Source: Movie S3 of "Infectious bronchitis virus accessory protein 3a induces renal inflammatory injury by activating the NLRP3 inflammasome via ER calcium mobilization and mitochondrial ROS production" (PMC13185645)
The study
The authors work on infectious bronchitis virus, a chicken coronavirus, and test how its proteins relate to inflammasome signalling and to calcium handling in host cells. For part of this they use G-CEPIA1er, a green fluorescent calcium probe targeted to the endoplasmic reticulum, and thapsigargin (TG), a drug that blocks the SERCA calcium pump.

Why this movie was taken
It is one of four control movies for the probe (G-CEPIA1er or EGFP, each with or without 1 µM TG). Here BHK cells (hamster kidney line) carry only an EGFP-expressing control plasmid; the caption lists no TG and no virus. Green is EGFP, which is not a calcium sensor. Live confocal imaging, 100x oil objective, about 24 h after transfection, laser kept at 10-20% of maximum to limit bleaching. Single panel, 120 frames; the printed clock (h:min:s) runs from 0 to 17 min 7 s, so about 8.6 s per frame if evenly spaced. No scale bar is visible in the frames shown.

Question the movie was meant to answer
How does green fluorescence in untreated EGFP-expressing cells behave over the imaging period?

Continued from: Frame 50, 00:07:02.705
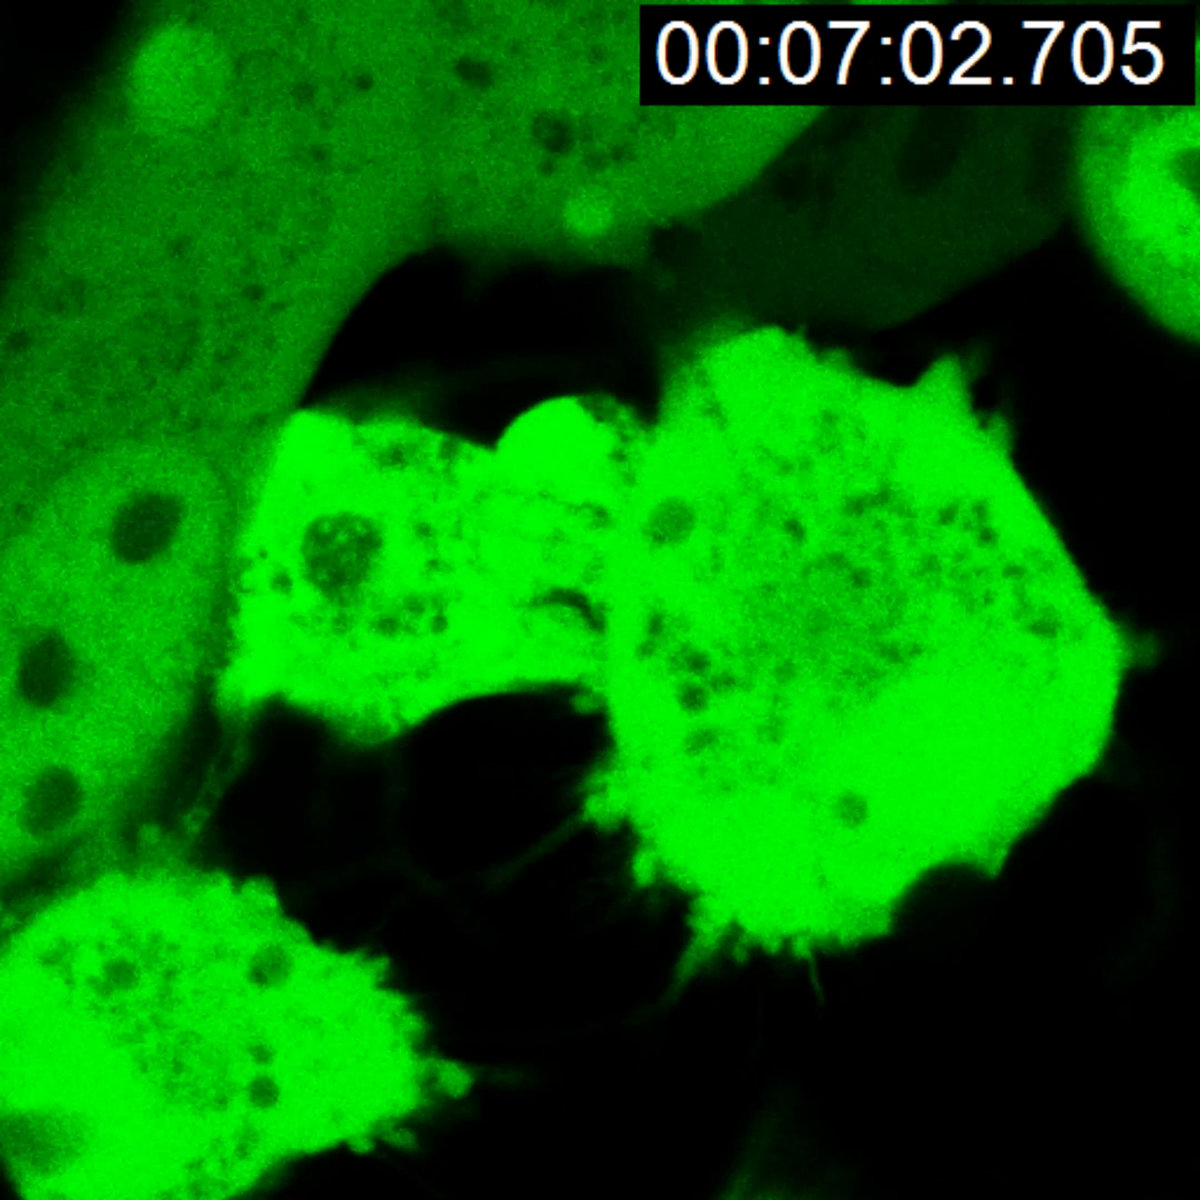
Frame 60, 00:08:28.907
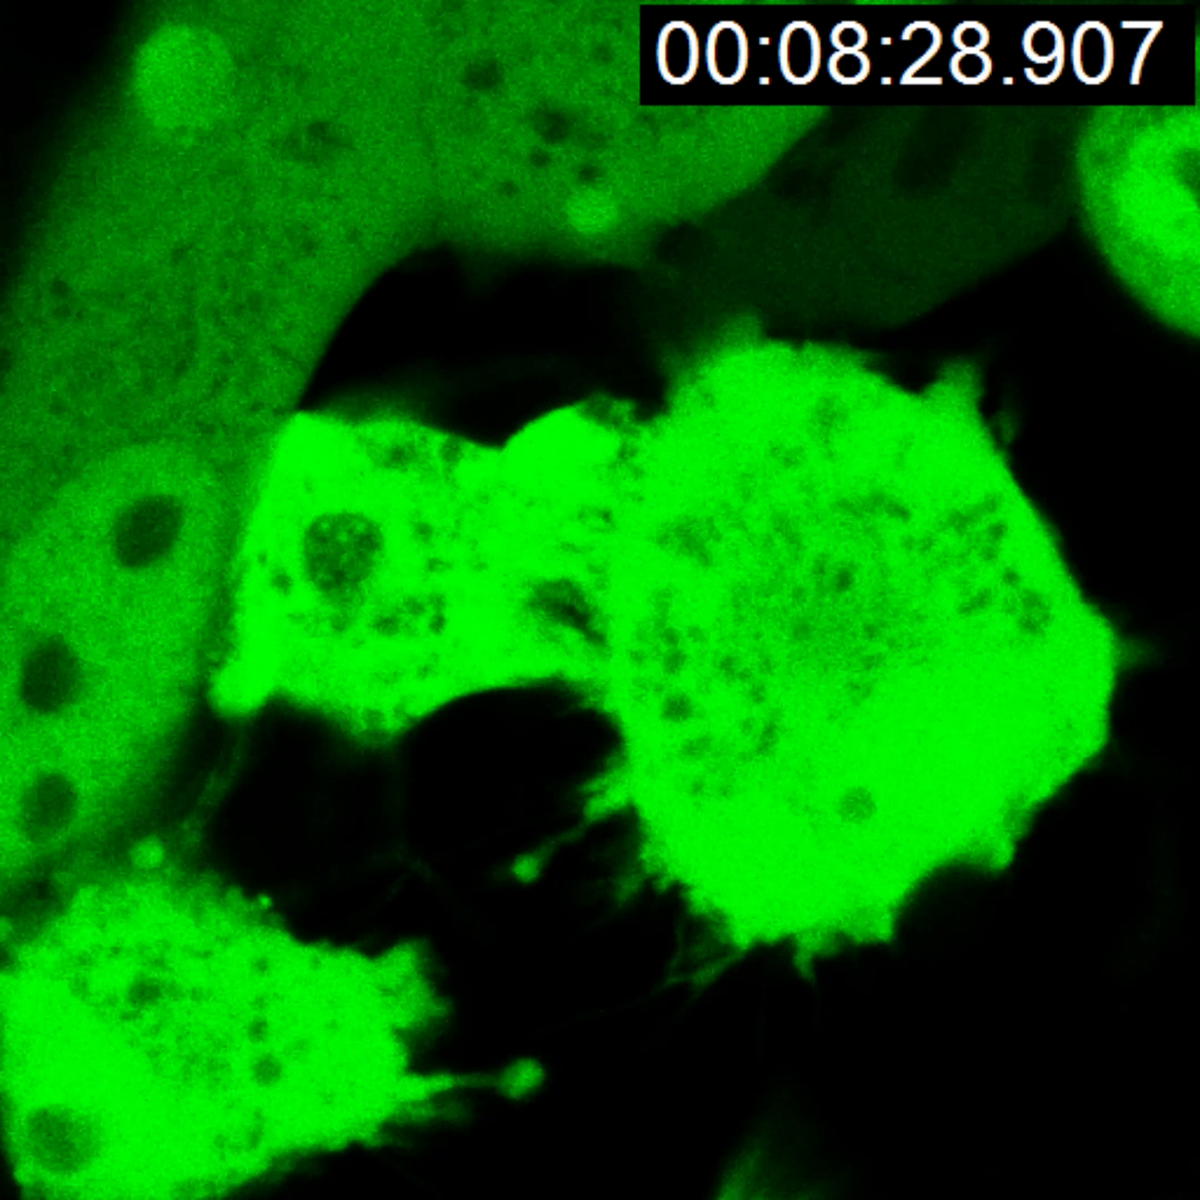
The two brightest reshaping cells are probably gathering cytosol into the ends of thin processes as these slacken or retract. In the lower bright cell, the faint fibre already running past the tethered bud gains a dim swelling at its far end by 7:28, which becomes a round, EGFP-filled bulb by about 7:46 and creeps inward by 8:28. The largest cell's straight fibre does much the same, and its small terminal bulb moves slowly back toward the cell as it brightens. Because both bulbs form on existing strands, away from the cell body, this supports swelling of retracting strands over blebbing from the cell cortex. Part of the brightening could be the strand ends entering the focal plane, since some vacuoles blur and others sharpen; the merged vacuole is lost from view by about 7:20.

The middle cell is changing on three sides. Its lower corner rounds up, the cleft at its contact with the largest cell almost doubles in area, and the large dome on its upper edge, stable until now, starts to sink at about 8:03. Tension pulling on that contact could explain the cleft, though thinning of the overlap would look similar.

EGFP in the unsaturated cells still shows no clear fading.

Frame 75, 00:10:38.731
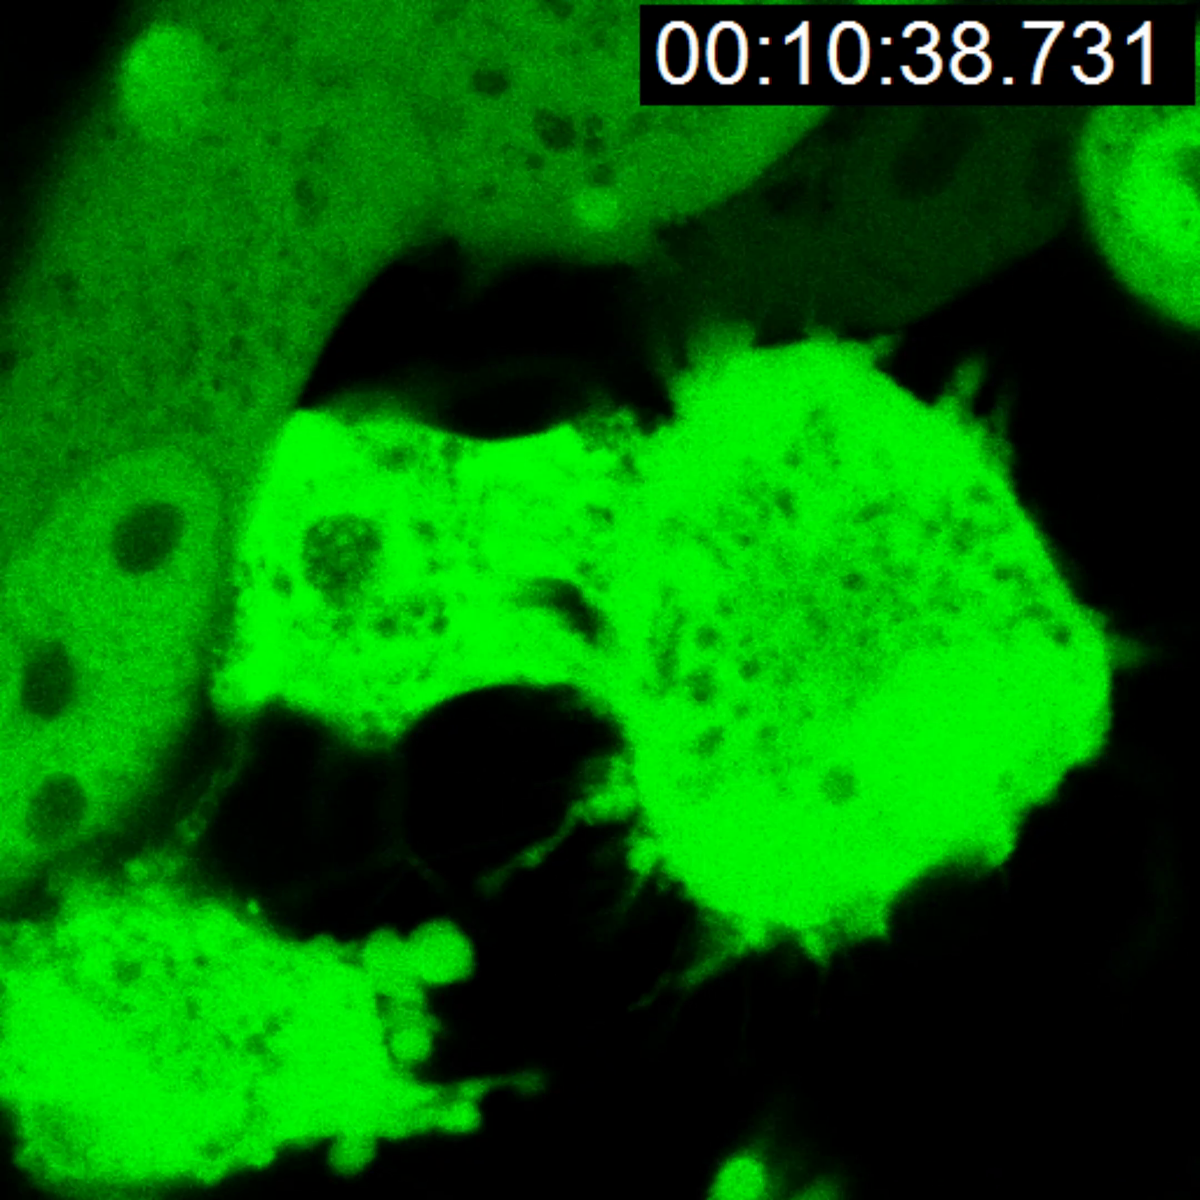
The lower bright cell now appears to be blebbing from its contracting edge. Its tip raises a club-shaped finger by about 8:46, which shortens by 9:29. Round, EGFP-filled knobs then spread along the edge, and one swells markedly between 10:21 and 10:38. Spheres growing this fast directly from the cell body fit cytosol being pushed under membrane that has come off the actin cortex, so here I favour blebs over beaded strands.

The strand beside them still supports beading: its two bulbs enlarge and draw into the cell by 10:21, leaving a thin fibre. The largest cell likewise takes in its bulb by about 9:29, then puts out a new process along nearly the same line.

The middle cell's upper dome finishes collapsing by about 9:38, leaving a smooth, shallow edge, as expected if its cortex pulls in a large bleb. Another bright cell at the edge of the field fills a dim, thin process into a round lobe between 9:38 and 10:04, by cytosol flow or by rising into focus.

Blebbing could reflect stress from light or overexpression, but the cell keeps its EGFP, arguing against rupture. The unsaturated cells show no clear fading.

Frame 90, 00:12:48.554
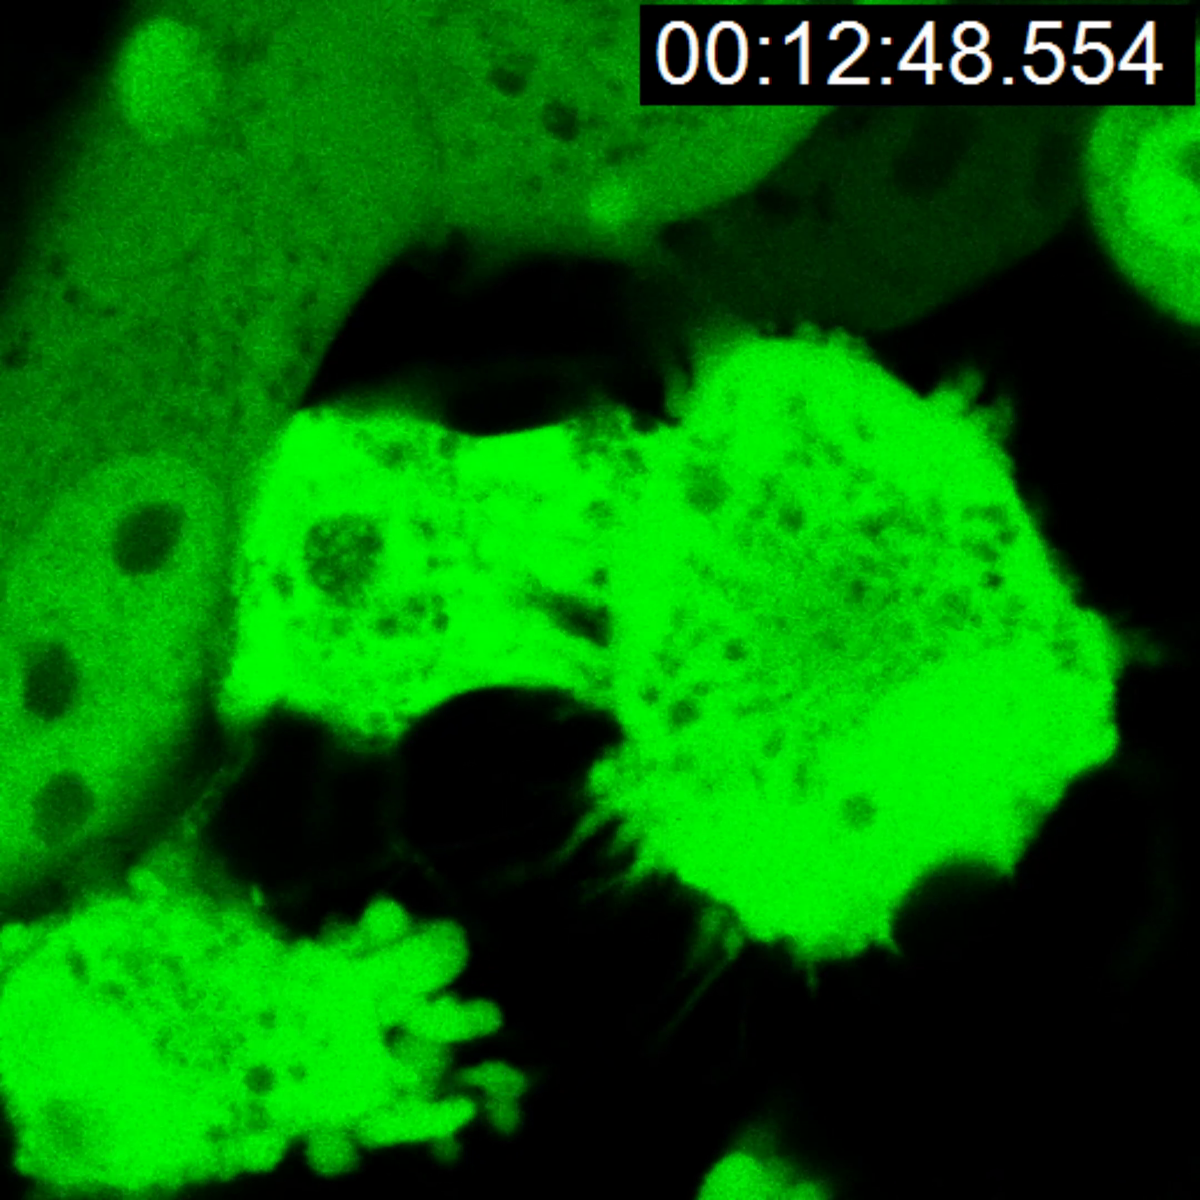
The lower bright cell is converting its round blebs into longer, blunt lobes, so cytosol is now filling sustained protrusions. A low knob in the middle of its edge reaches outward by 11:22 and is a finger by 11:47. The large upper knob narrows, then swells again by 12:22. Because the tips advance, retraction of the edge between them cannot explain everything. Simple blebs in other cells usually retract within a minute or two, so repeated blebbing from the same sites, or actin assembly inside the lobes, is probable. Clear vacuoles reappear in this cell from about 12:04, supporting a focus shift rather than their loss.

The largest cell keeps reeling in its beaded strand: the outer bulb moves inward between 11:22 and 12:04, and by 12:48 short spikes and faint straight fibres occupy that edge. Farther along, another process widens at its base by 12:04, then thins.

EGFP still shows no clear fading in the unsaturated cells, despite this vigorous reshaping.

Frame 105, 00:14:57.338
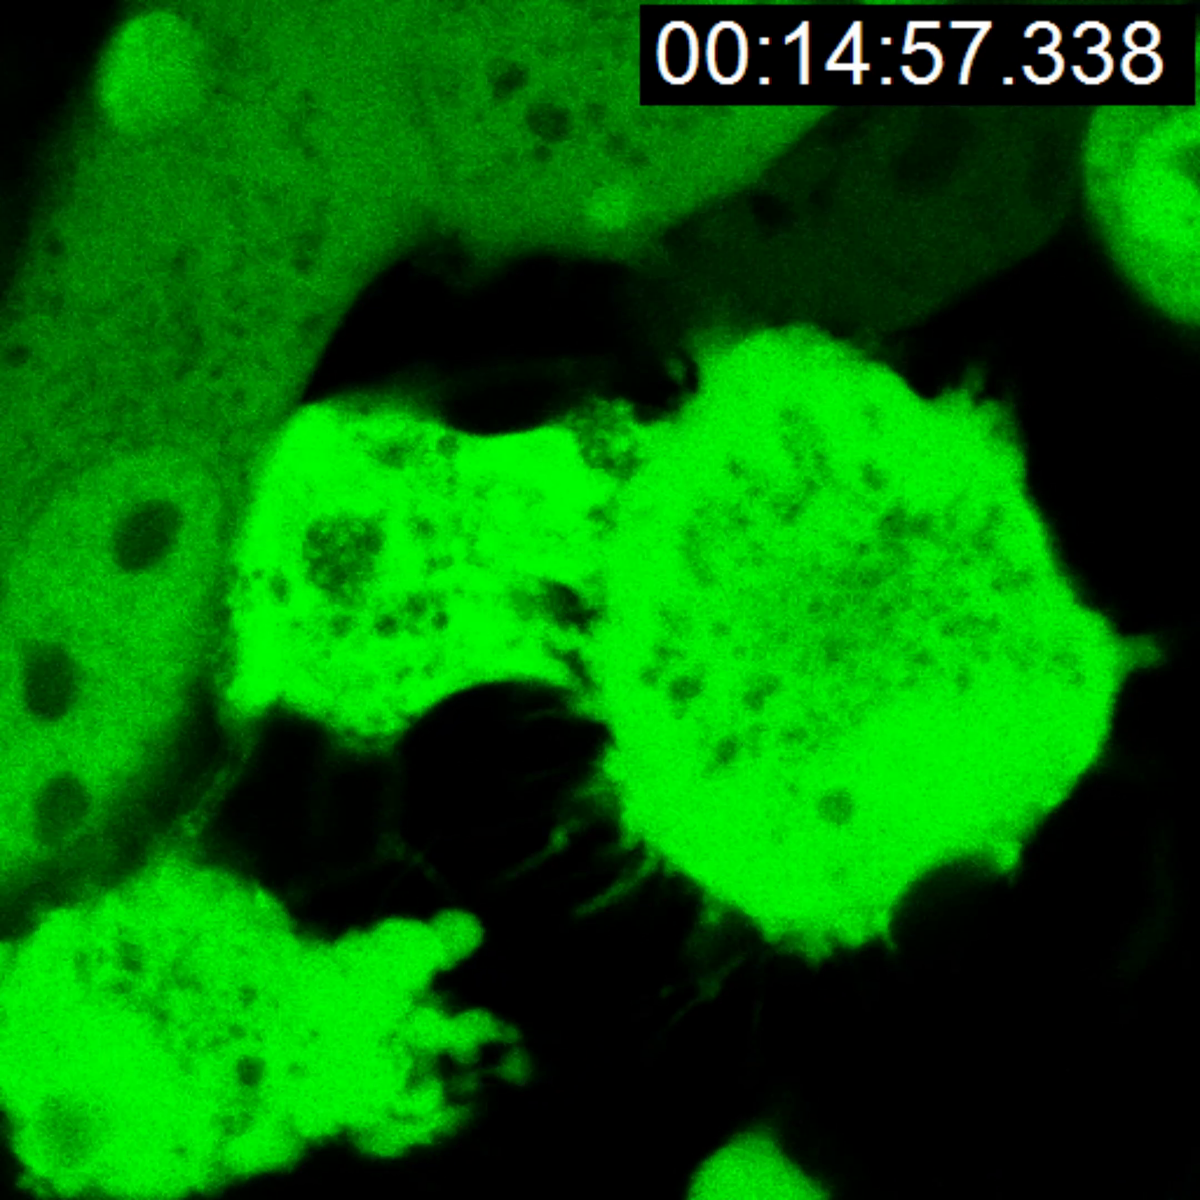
The lower bright cell keeps inflating and emptying its lobes, as expected if pressure pushes out blebs and the re-forming cortex draws them back. Its upper lobe swells into a broad dome by 13:14 and stays rounded until about 14:14, then narrows to a small-tipped finger by 14:40. The middle finger shortens, rounds up by 13:31, then breaks into knobbly lobes by 14:57. My "sustained protrusions" was therefore too strong. Below them, a thin strand carries a bulb by about 13:50 and ends in a beaded cluster, so beading and blebbing coexist.

The largest cell shifts cytosol outward along one process: it lengthens by 14:14, and by 14:57 a small bead sits well away from the cell on a thinned fibre. Where it meets the middle cell, the existing cleft keeps about its earlier size while a second one opens below it by 14:14 and lengthens by 14:57, probably as tension peels apart their contact or thins the overlapping edges.

The unsaturated cells still show no clear EGFP fading, so the signal remains steady despite this reshaping.

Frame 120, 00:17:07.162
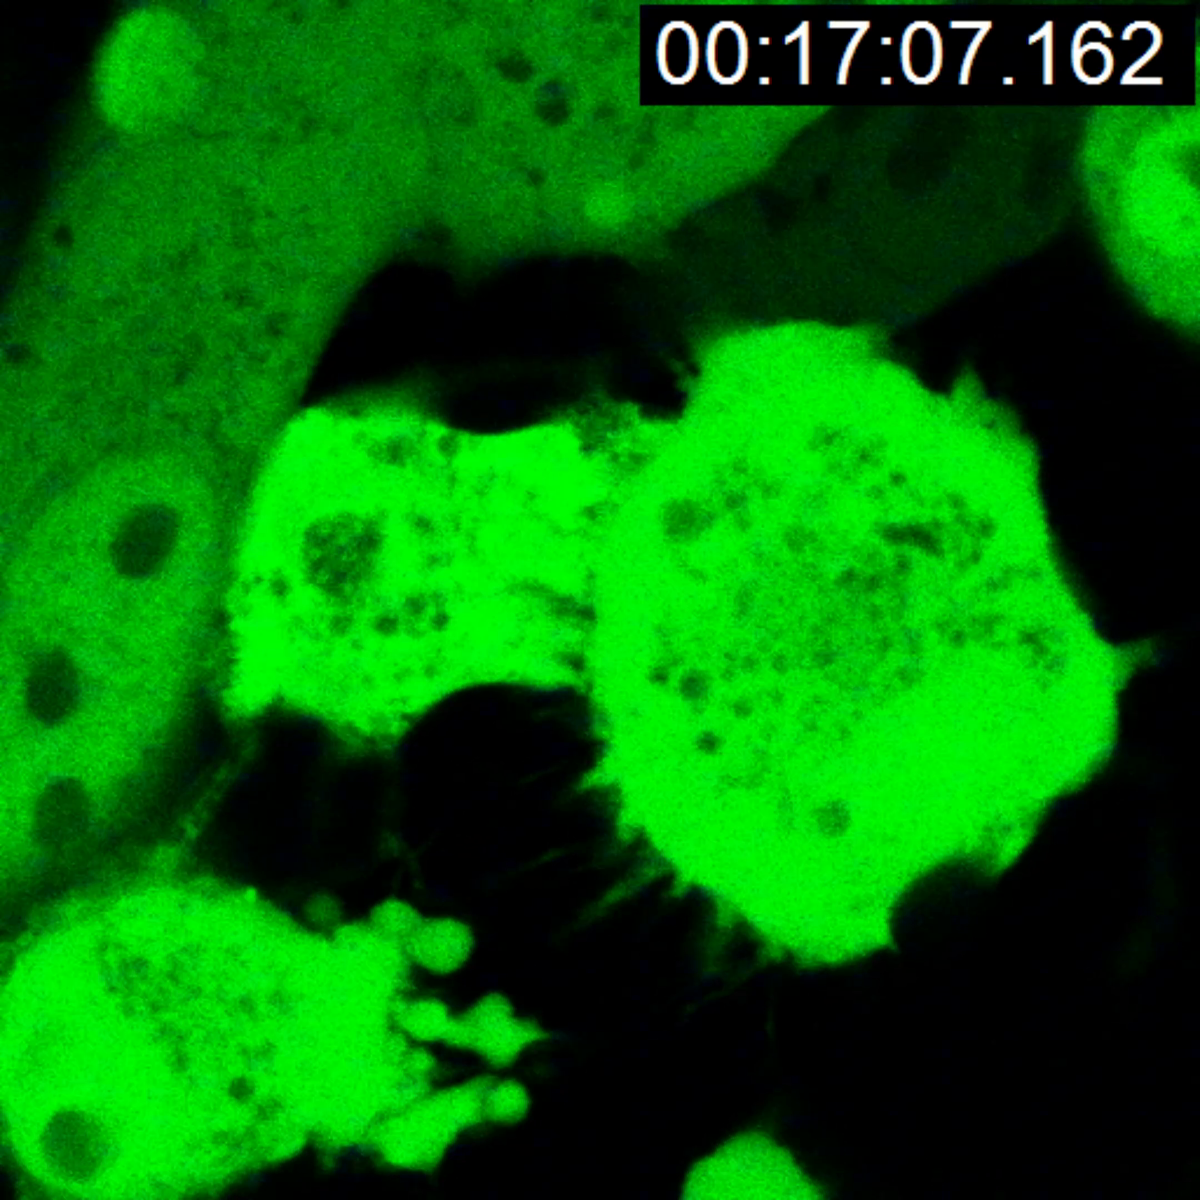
The lower bright cell is separating its lobes into round, EGFP-filled beads on narrow necks while its main body rounds up. Its middle cluster resolves into two linked beads by 16:06, and the outer one enlarges by 16:41 before becoming pointed. By 17:07 the upper lobe carries a sphere and the lower finger has a terminal bead. Cytosol is probably gathering into beads as cortical contraction thins the connections, though blebs with constricted necks could look similar. A round dark body sharpens in the cell's smooth, vesicle-free, EGFP-rich region. The same arrangement was faintly visible from the start and matches the dimmer cell's nucleus, so it is probably a nucleolus in an interphase nucleus rather than a vacuole.

The largest cell draws in its bead by about 16:06, leaving spikes and fine fibres. The clefts beside the middle cell narrow, so my suggested peeling of their contact was not progressive. The bright cell at the edge of the field keeps pushing in: its lobe in view has roughly tripled in area since 10:38.

Over 17 minutes, EGFP ends within a few per cent of its start in the unsaturated cell with the clear nucleus. Bleaching therefore appears slight, though saturation hides small losses in the brightest cells, and G-CEPIA1er needs its own untreated control.

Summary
These BHK cells make EGFP, which diffuses through cytosol and nucleus but is kept out of vesicles and, largely, what are probably nucleoli. Its signal reports protein amount, cell thickness and focus, not calcium. Expression varies widely between cells, probably with plasmid dose.

The cells reshaped throughout while keeping their EGFP. In the lower bright cell, two vacuoles probably fused between 0:34 and 0:42, and the tip ruffled until about 4:18. The cell then retracted, its area in view falling by roughly 30% by about 10:00 before partly recovering, and by 7:02 its edge was scalloped with small buds. From about 10:20 round knobs swelled from this edge, becoming blunt lobes by 12:48 and linked beads by 17:07. Contraction pushing cytosol under detached membrane probably drove this, though beading of retracting strands contributed. The largest cell cycled between spikes, knobs and retraction fibres and kept its overall form. The middle cell's upper dome collapsed between about 8:03 and 9:38, and clefts at its contact with the largest cell opened mainly by 8:20 and narrowed after about 15:00. From about 9:38 another bright cell pushed a lobe in from the edge of the field. The dimmer cells changed less.

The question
EGFP fluorescence stayed roughly steady over 17 minutes. In the unsaturated cell with a clear nucleus, followed as it drifted, signal rose by about 10% to a peak near 8:37, then slipped by about 3-5%, ending 3-8% above its start in nucleus and cytoplasm. An early rise in several dim cells probably reflects focus or laser settling. Local changes at moving edges and rounded bodies fit thickness and focus.

The movie therefore answers the question for large changes: untreated EGFP does not fade appreciably here. Small losses remain uncertain because the brightest cells are near saturation and focus shifts. It says nothing about ER calcium. It also cannot stand in for the probe: in the companion untreated G-CEPIA1er movie the dimmer cells lose more than half their signal over a similar time, by bleaching, calcium loss or focus, if acquisition was comparable. A fall in G-CEPIA1er after TG should be judged against that movie, not this one.

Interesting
1. The lower bright cell switches from ruffling to blebbing and beading (4:18 to 17:07) while the other bright cells stay spread. This could be light or expression stress or early death; a persistent probable nucleolus argues against mitotic rounding. In the companion EGFP movie with TG, bright cells also round and bleb within about 4 minutes while dim ones stay spread, so expression or light is plausible in both, though TG could add to it there. In other cells calcium rises sharply in expanding blebs (PMC7817837), which EGFP cannot report, so blebbing cells would be poor choices for a calcium trace. I am confident of the change, not its cause. Vary laser dose, and add an actin reporter, annexin V and a ROCK inhibitor.

2. The middle cell holds a large, speckled, EGFP-poor body in place for 17 minutes. It could be an autolysosome or multivesicular vacuole, or a nucleolus. My confidence is low. Hoechst, fibrillarin, LAMP1 and LC3 labelling would separate these.

3. At the upper dim cell's margin, a faint rounded area becomes a distinct, brighter sphere by about 8:30 and shifts outward mainly after about 12:48. It may be a bulge thickening or entering focus, or an overlapping neighbour. Confidence is moderate that it is real. Z-stacks with a membrane dye, plus photobleaching to test cytosolic continuity, would decide.

